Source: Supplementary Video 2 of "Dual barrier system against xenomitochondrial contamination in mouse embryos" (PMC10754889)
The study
The authors fuse a mitochondria-rich part of bovine embryos into mouse embryos (called mtB-M embryos) and study their development. Some mtB-M embryos are combined with tetraploid mouse embryos, made by electrofusing two-cell embryos, before transfer to recipient females.

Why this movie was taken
It demonstrates the method for combining the embryos. One mtB-M embryo at the four-cell stage and one tetraploid embryo with two blastomeres, both ICR mouse with the zona pellucida removed, are pipetted gently through a glass pipette in M2 medium with 1 mg/mL phytohaemagglutinin P (PHA-P) at 20 °C. By the stated cell numbers, the two-cell embryo should be the tetraploid one; the frames do not label them. Transmitted light, single panel, no fluorescent marker. Captions describing the handling appear on screen. Scale bar 200 µm. No clock is seen in the frames checked; frame interval and playback speed are not stated, and many frames are repeats.

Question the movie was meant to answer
How are the two embryos handled, and what happens to their positions, contact and shape during the procedure?

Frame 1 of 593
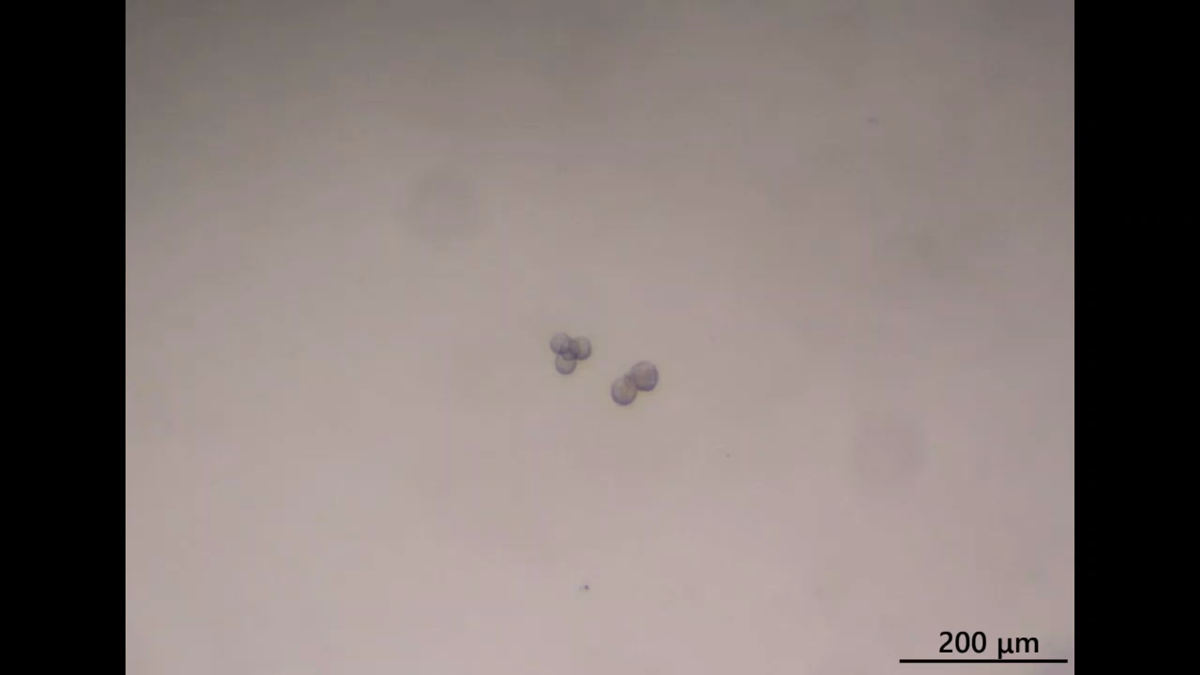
Two mouse embryos at early cleavage lie free in medium, stripped of the zona pellucida, the glycoprotein shell that normally keeps an embryo's cells together and prevents it from sticking to others. The pair with larger, round blastomeres should be the tetraploid embryo: electrofusion merges a two-cell embryo into one cell, which then divides again. The cluster of smaller cells should be the four-cell mtB-M embryo; three blastomeres are clear, and the fourth is probably hidden beneath them. This size difference fits cleavage, which partitions a similar volume of cytoplasm into more cells without growth.

Before compaction, which in mouse normally begins at the eight-cell stage, E-cadherin adhesion is weak and cortical tension keeps blastomeres spherical, as their distinct outlines show here. PHA-P, a multivalent lectin, can bridge surface glycans on neighbouring cells, so it should substitute for that missing adhesion once the embryos touch. In other mouse chimeras, tetraploid cells contribute mainly to placenta and other extraembryonic tissues, which is probably why they are used here to support the mtB-M embryo.

For now the embryos are separate, about one blastomere's width apart. The lectin cannot bridge that gap, so pipetting must bring their membranes together.

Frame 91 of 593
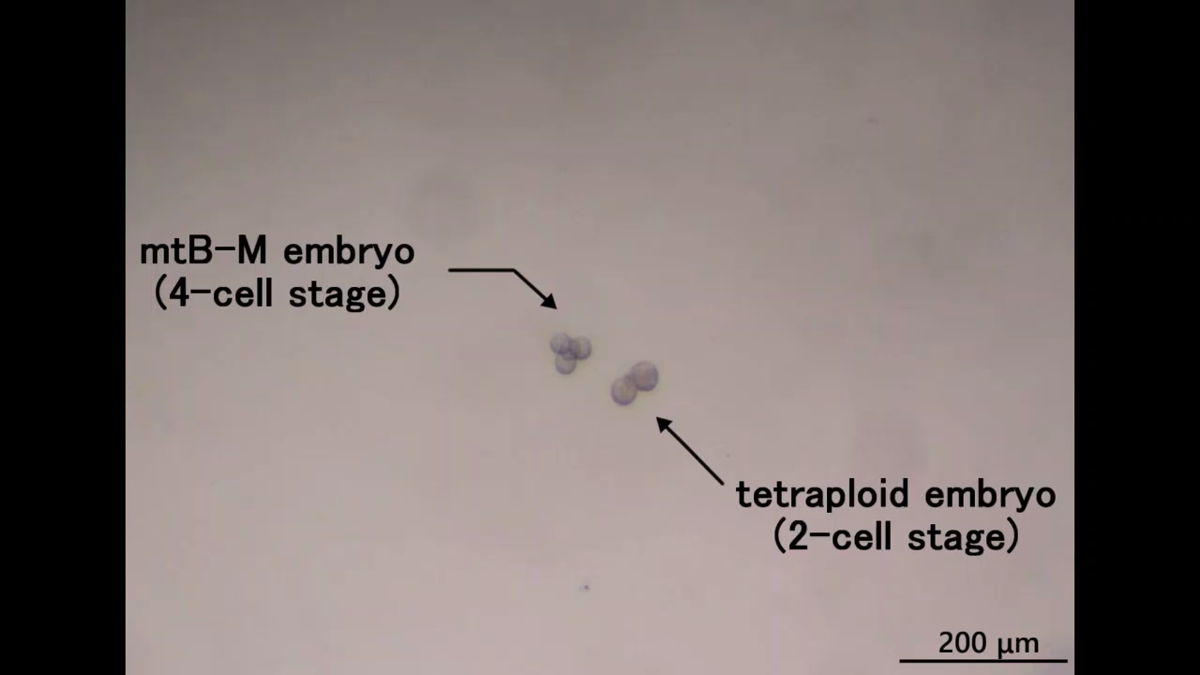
The on-screen labels now confirm the identities inferred earlier: the cluster of smaller cells is the four-cell mtB-M embryo, and the pair of larger cells is the two-cell tetraploid embryo. Their blastomeres differ by roughly 1.3-fold in diameter, or about twofold in volume. That is what cleavage predicts if two embryos of similar total cytoplasm are divided into four cells and two, so the tetraploid cells need not have grown to be larger.

Neither embryo visibly moves, divides or changes shape, and the gap between them persists. Blastomeres within each embryo remain in contact, while the two embryos have not yet joined, which fits the need for physical contact before PHA-P can bridge their surfaces. The image may simply be held still for labelling, so this stability says little about how the embryos behave over real time.

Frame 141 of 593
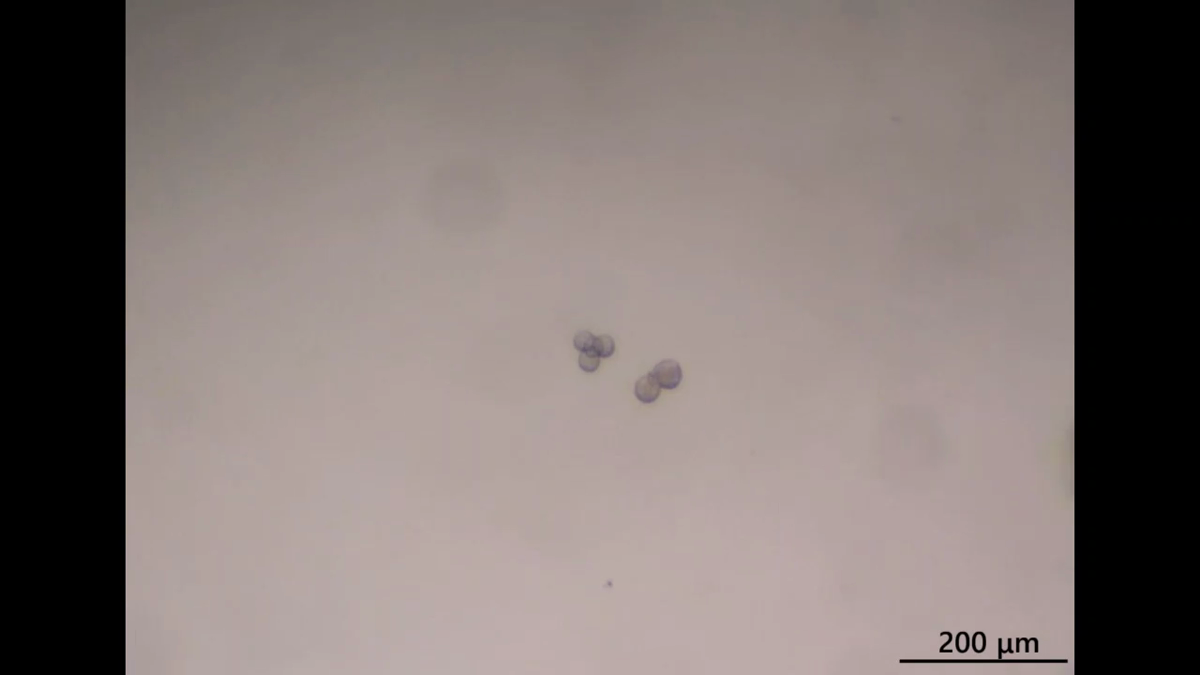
The two embryos still sit apart as independent units, and nothing yet shows PHA-P joining them. Both shift by the same small amount, less than one blastomere diameter, but nearby specks shift with them, so this is the dish or the view moving rather than the embryos migrating. Cleavage-stage mouse embryos have no known means of crawling, so closing the gap must depend on outside force.

Each embryo keeps its orientation and its rounded cells through this shift. Blastomeres within each embryo stay attached without the zona, which suggests that their existing contacts, perhaps now reinforced by the lectin, can withstand this slight disturbance. The movement does not test whether they can withstand pipette flow. The picture also moves again once the labels clear, supporting the earlier suspicion that it was held still. A blurred shadow just entering at the edge of the field could be the pipette approaching, but it has not reached either embryo.

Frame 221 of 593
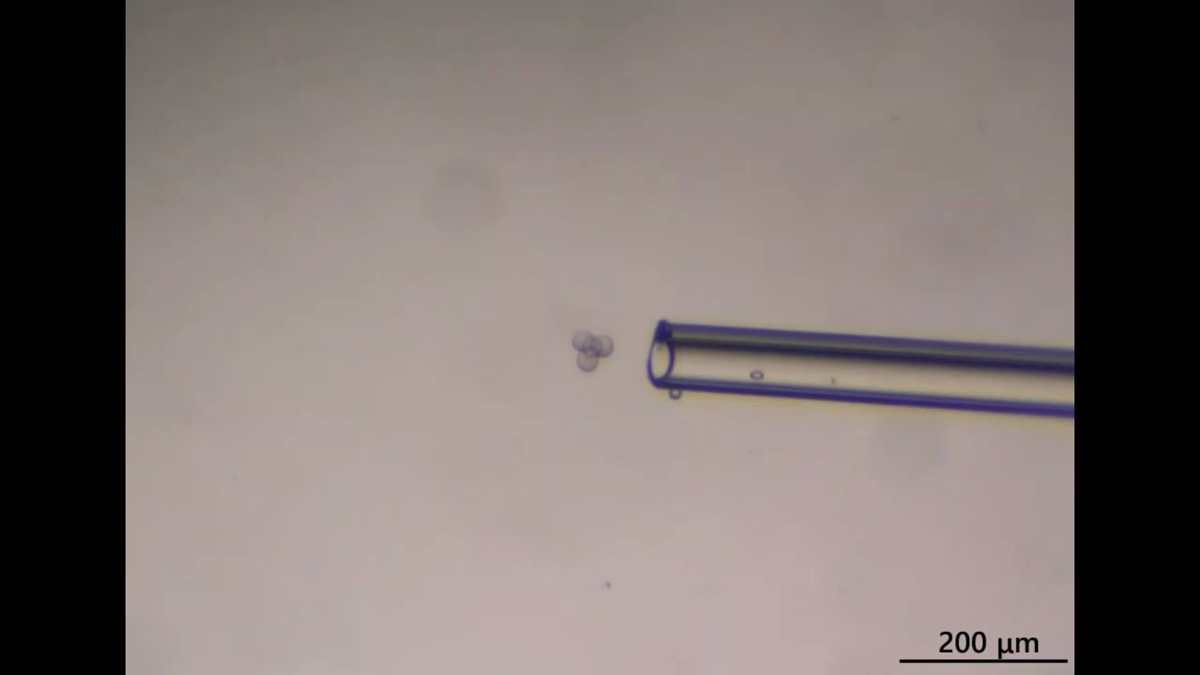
The tetraploid embryo is taken first, leaving the mtB-M embryo where it lay. The shadow noted earlier was indeed the pipette. Its mouth reaches the tetraploid pair while both cells are still round and attached. The pair then appears inside the bore, about 200 µm behind the mouth, as one blurred mass roughly 70 µm long, and afterwards travels beyond the visible bore. Suction therefore draws the embryo in and keeps carrying it deeper.

The mass is about as long as the pair laid end to end, 67 µm outside the glass, so its two cells probably entered in line and stayed attached, although defocus hides the boundary between them. The opening is wider than one tetraploid blastomere but narrower than two side by side, which favours that lengthwise entry with little squeezing. The mtB-M embryo keeps its orientation and rounded cells a short distance away, which fits suction weakening steeply with distance from the mouth. The embryos have not yet touched.

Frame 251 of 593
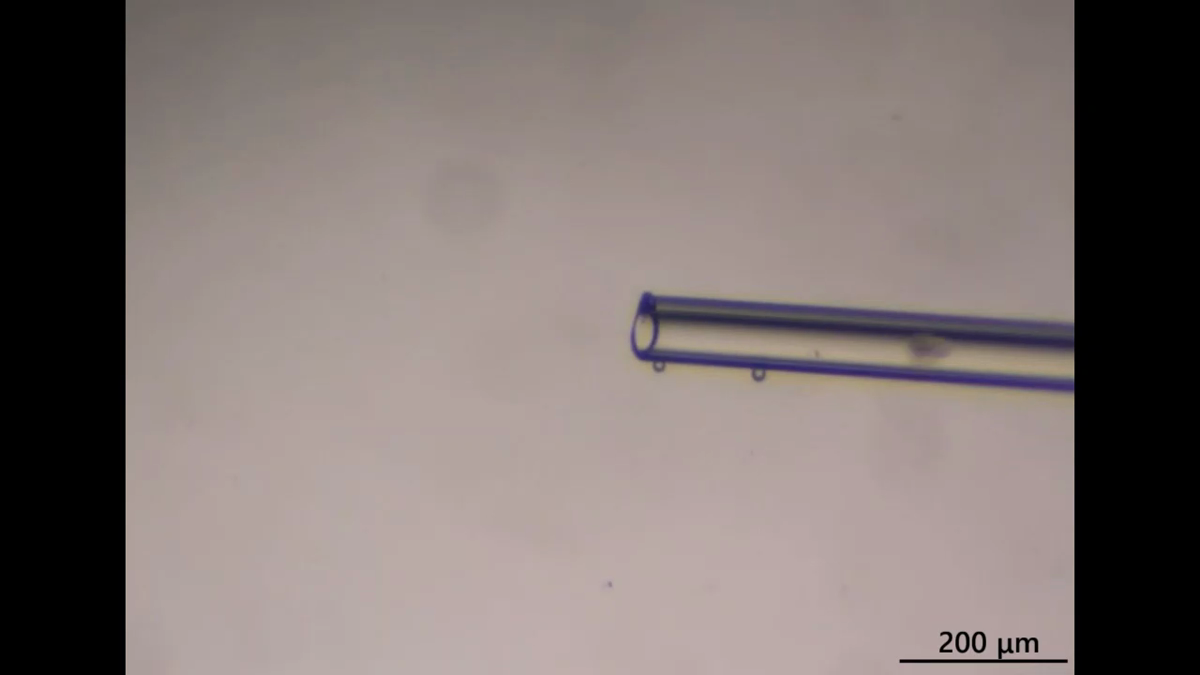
The mtB-M embryo has now followed the tetraploid embryo into the pipette, so both have left open medium for the same narrow column of fluid, where flow could push them together. As the mouth approaches, the mtB-M embryo keeps its rounded cells and orientation. It is caught half inside the opening, then carried rapidly up the bore, where a blurred cellular mass about 50 µm long now lies well over 300 µm from the mouth.

That mass is most likely the mtB-M embryo alone: it matches this embryo's own width of 50–55 µm, whereas both embryos in line would be about twice as long, and the tetraploid pair had already gone beyond the visible bore. The two therefore still seem separate, with the tetraploid embryo deeper in the glass, and nothing shows that they have touched or that PHA-P has bridged them. The glass distorts the view, making the mass unreliable evidence of flattened cells.

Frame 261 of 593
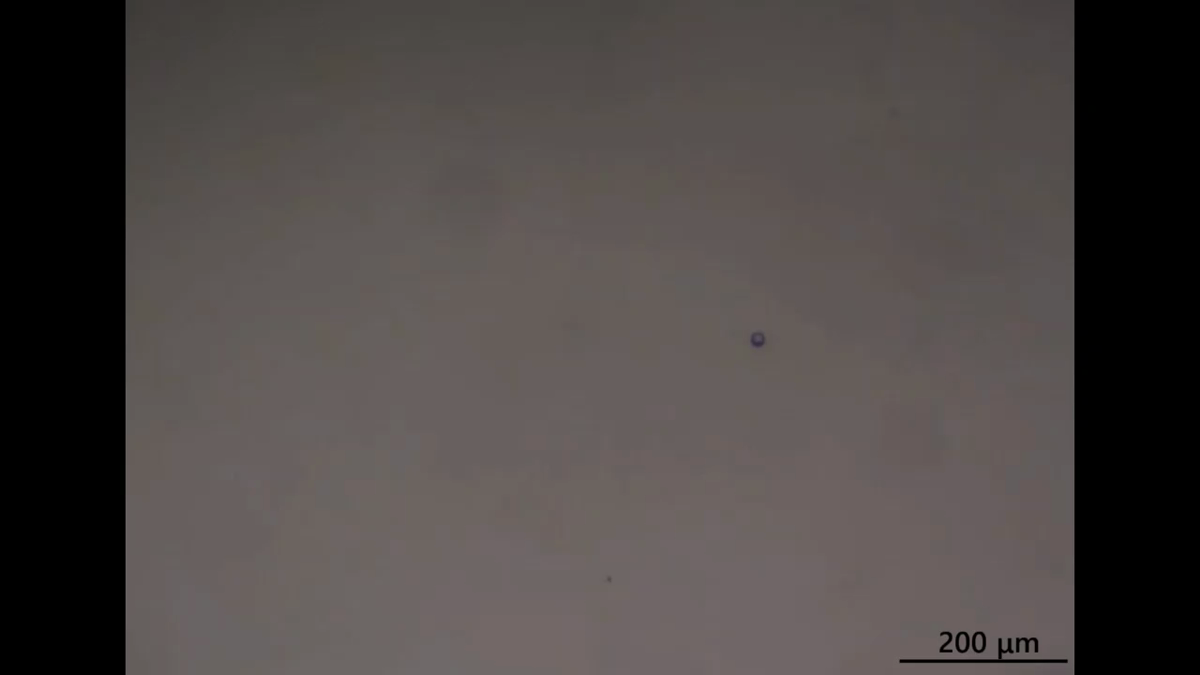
Neither embryo can be followed over this interval. The pipette has left the field, and the cellular mass last seen in its bore went out of view with it, so the embryos are most likely still inside. No embryo, loose blastomere or obvious cell debris remains in the open medium. Uptake therefore left no cells behind in this field, although this does not show that every blastomere stayed attached inside the pipette.

Any contact between the two embryos is now hidden. If flow presses them together, PHA-P could begin cross-linking their surface glycans, but nothing here shows that. The uniform dimming looks like an editing fade rather than a change in the medium, so the next view may follow an unknown gap.

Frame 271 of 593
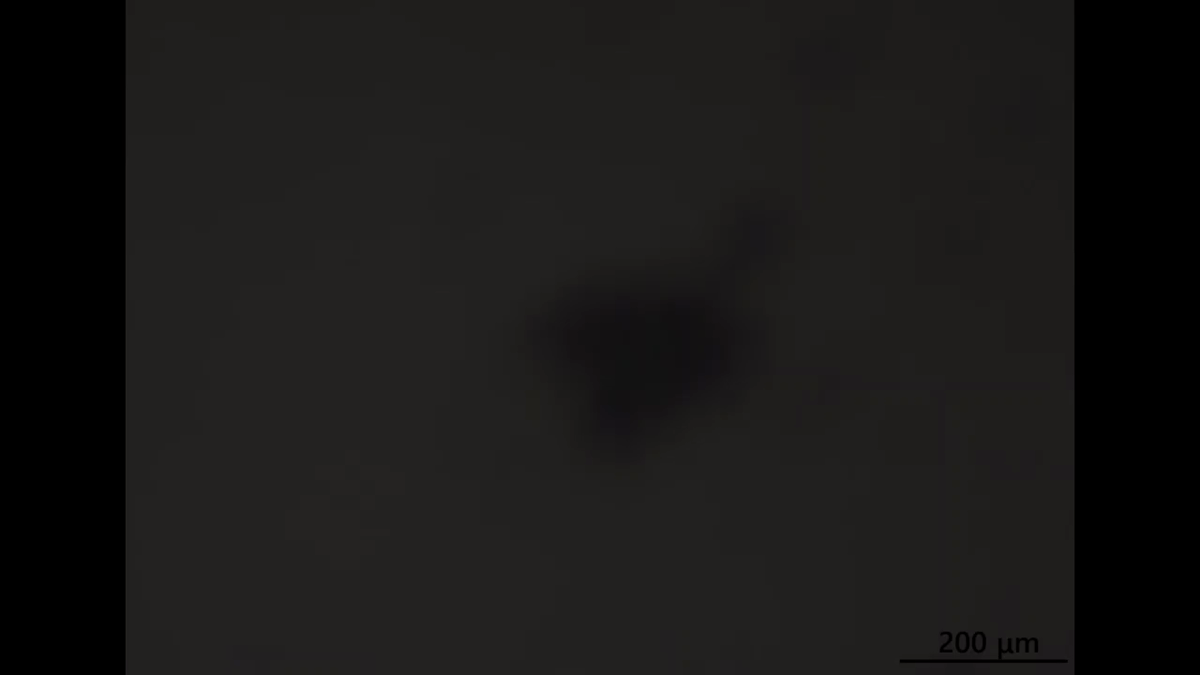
Neither embryo can be identified in this view, so it says nothing about whether they have met. The picture has darkened further as the scene fades out, and a badly defocused mass about 250 µm across, with a smaller lobe on one side, now fills the middle of the field. It is too large to be the embryos: even allowing for the fade it blocks more than twenty times as much light as the two embryos together, and blur spreads a shadow without adding to it. It is more likely other material or an object far from the focal plane, come into view as the dish or focus moved.

The embryos were last seen going into the pipette and no expulsion is shown, so they are probably still in the glass. If they are pressed together there, PHA-P could already be bridging their surface glycans, since lectin binding needs only contact and no new adhesion proteins, but that remains unseen.

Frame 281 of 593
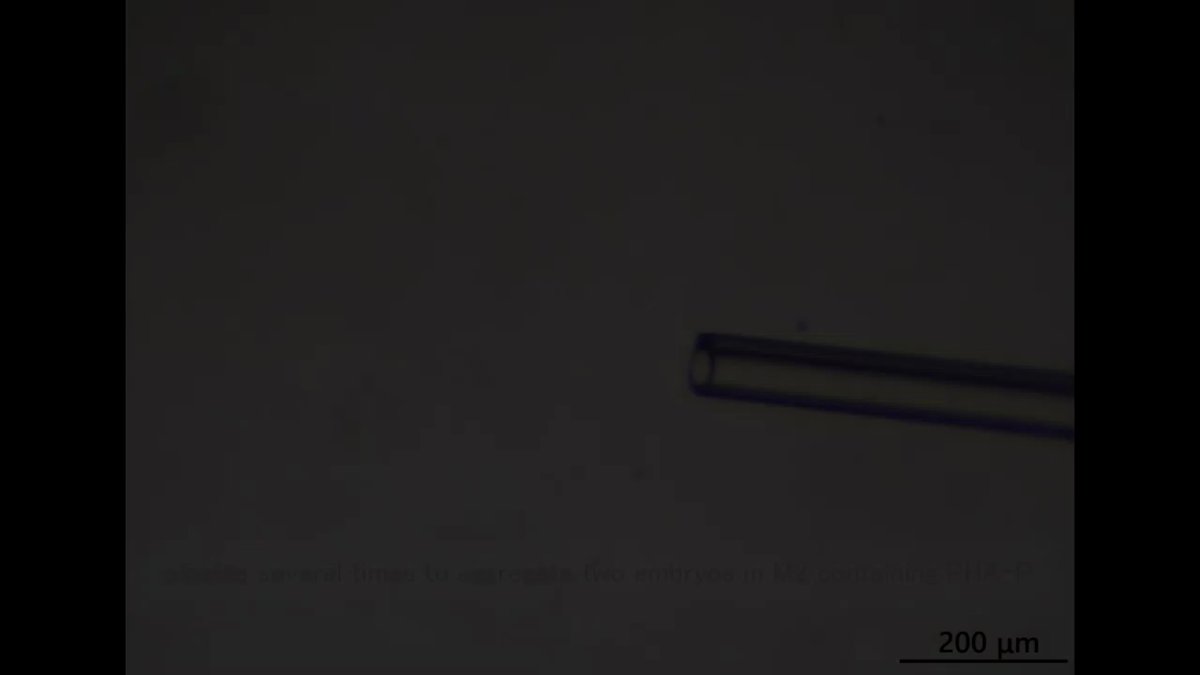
The two embryos are still out of sight, so this interval gives no evidence of whether they have joined. A new scene is fading in: the large blurred mass is gone, and the pipette lies in open medium with no embryo at its mouth or in the visible part of its bore. The embryos may be farther up the pipette or outside the field, and an unknown time may have passed between scenes. The caption, still faint, says that they are pipetted several times in M2 containing PHA-P to aggregate them.

Repeated passes probably help by bringing the embryos together inside the narrow column and giving the lectin more chances to bridge their surface glycans. Flow can also pull weakly bound cells apart, so staying joined after expulsion would be better evidence of adhesion than touching inside the glass.

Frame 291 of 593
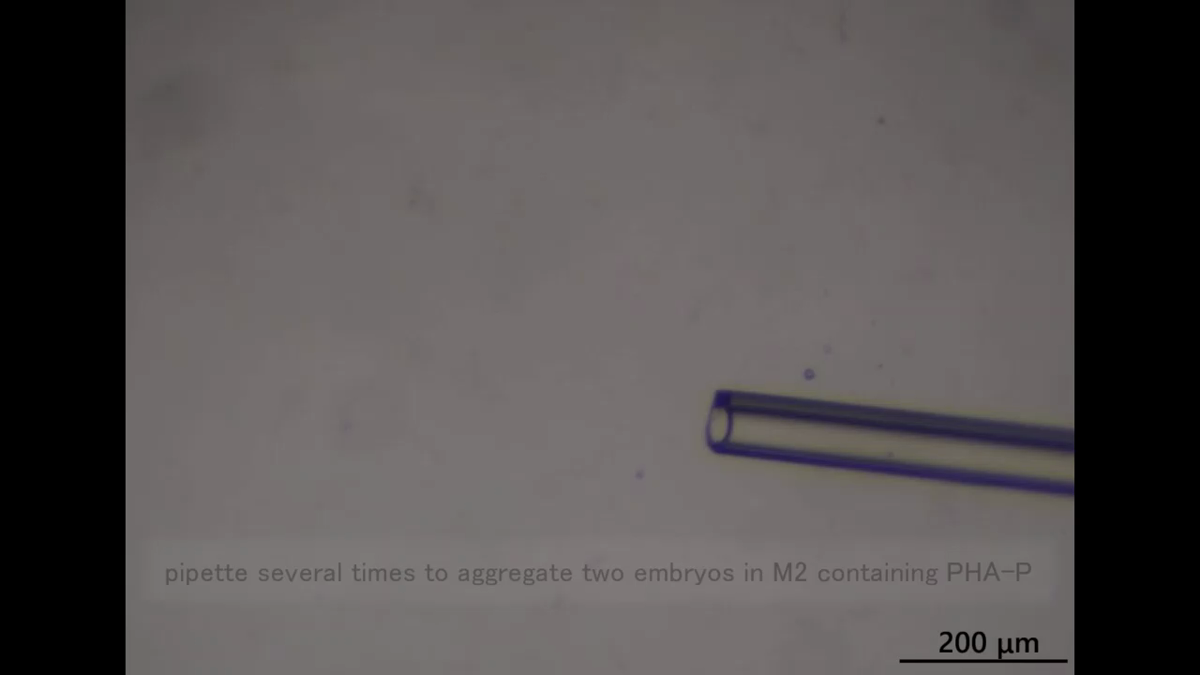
Neither embryo is visible during this interval, so it gives no new evidence of contact or PHA-P bridging. The scene has brightened after the fade, and about 430 µm of pipette bore is now clearly free of cells. The open medium is empty too, so the embryos are either farther up the glass or outside the field. No expulsion or uptake occurs in view.

The pipette shifts sideways by roughly 70 µm, and a nearby particle moves almost as far. Viscous fluid dragged along by the glass could explain this, so it is not evidence of flow into or out of the mouth.

The opening is about 50 µm wide, roughly one and a half tetraploid blastomeres. Single cells should pass with little squeezing, but two tetraploid cells side by side would not fit without deforming. The embryos would probably have to line up lengthwise, which would favour end-to-end contact.

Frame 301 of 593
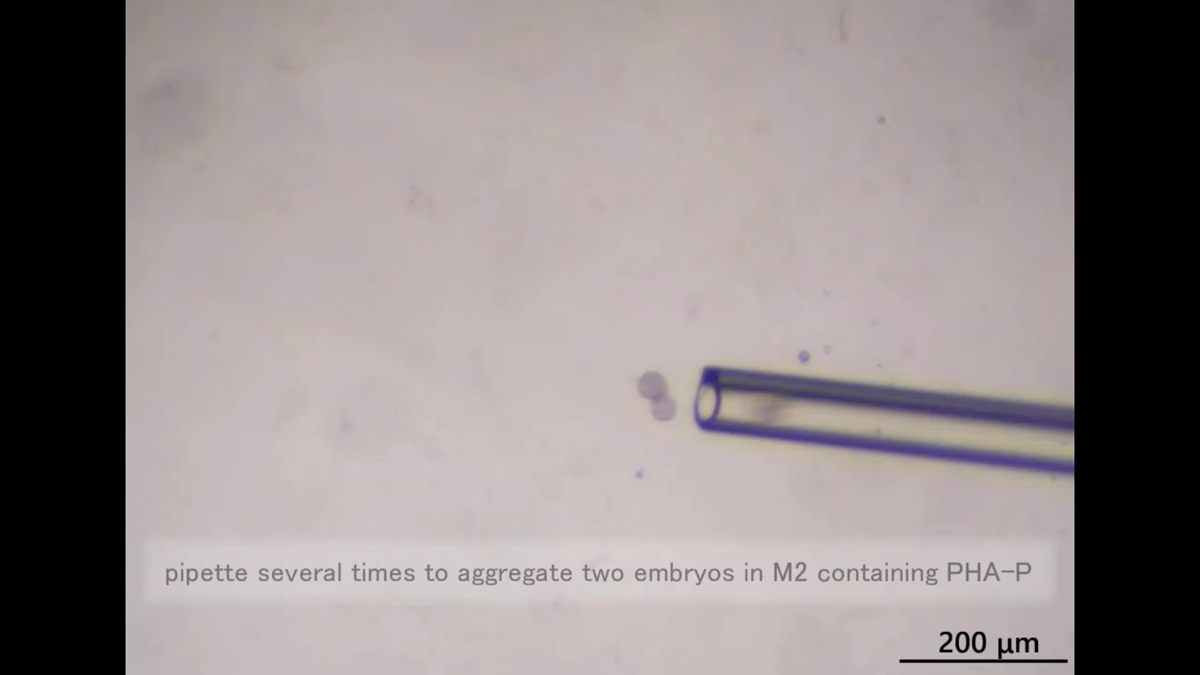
The embryos are coming back out of the pipette, apparently as separate units, so PHA-P has not yet bound them together. A pair of round, touching blastomeres now lies just beyond the mouth, while a second, blurred cellular mass sits about 75 µm inside a bore that was empty before. Outflow from farther up the glass is the likeliest cause, though the expulsion itself falls between views. More than a blastomere's width separates the two, so either they never pressed together inside or any lectin bridges were too few to resist the flow.

The released pair is most likely the tetraploid embryo: its two cells are large, about 30–35 µm across like those seen at the start, against roughly 27 µm for mtB-M blastomeres, and no others show beneath them. It went in first, yet last in should be first out, so an unseen pipetting cycle or separate reloading probably took place during the fade.

The released cells are round, so any squeezing was probably elastic and undone by cortical tension.

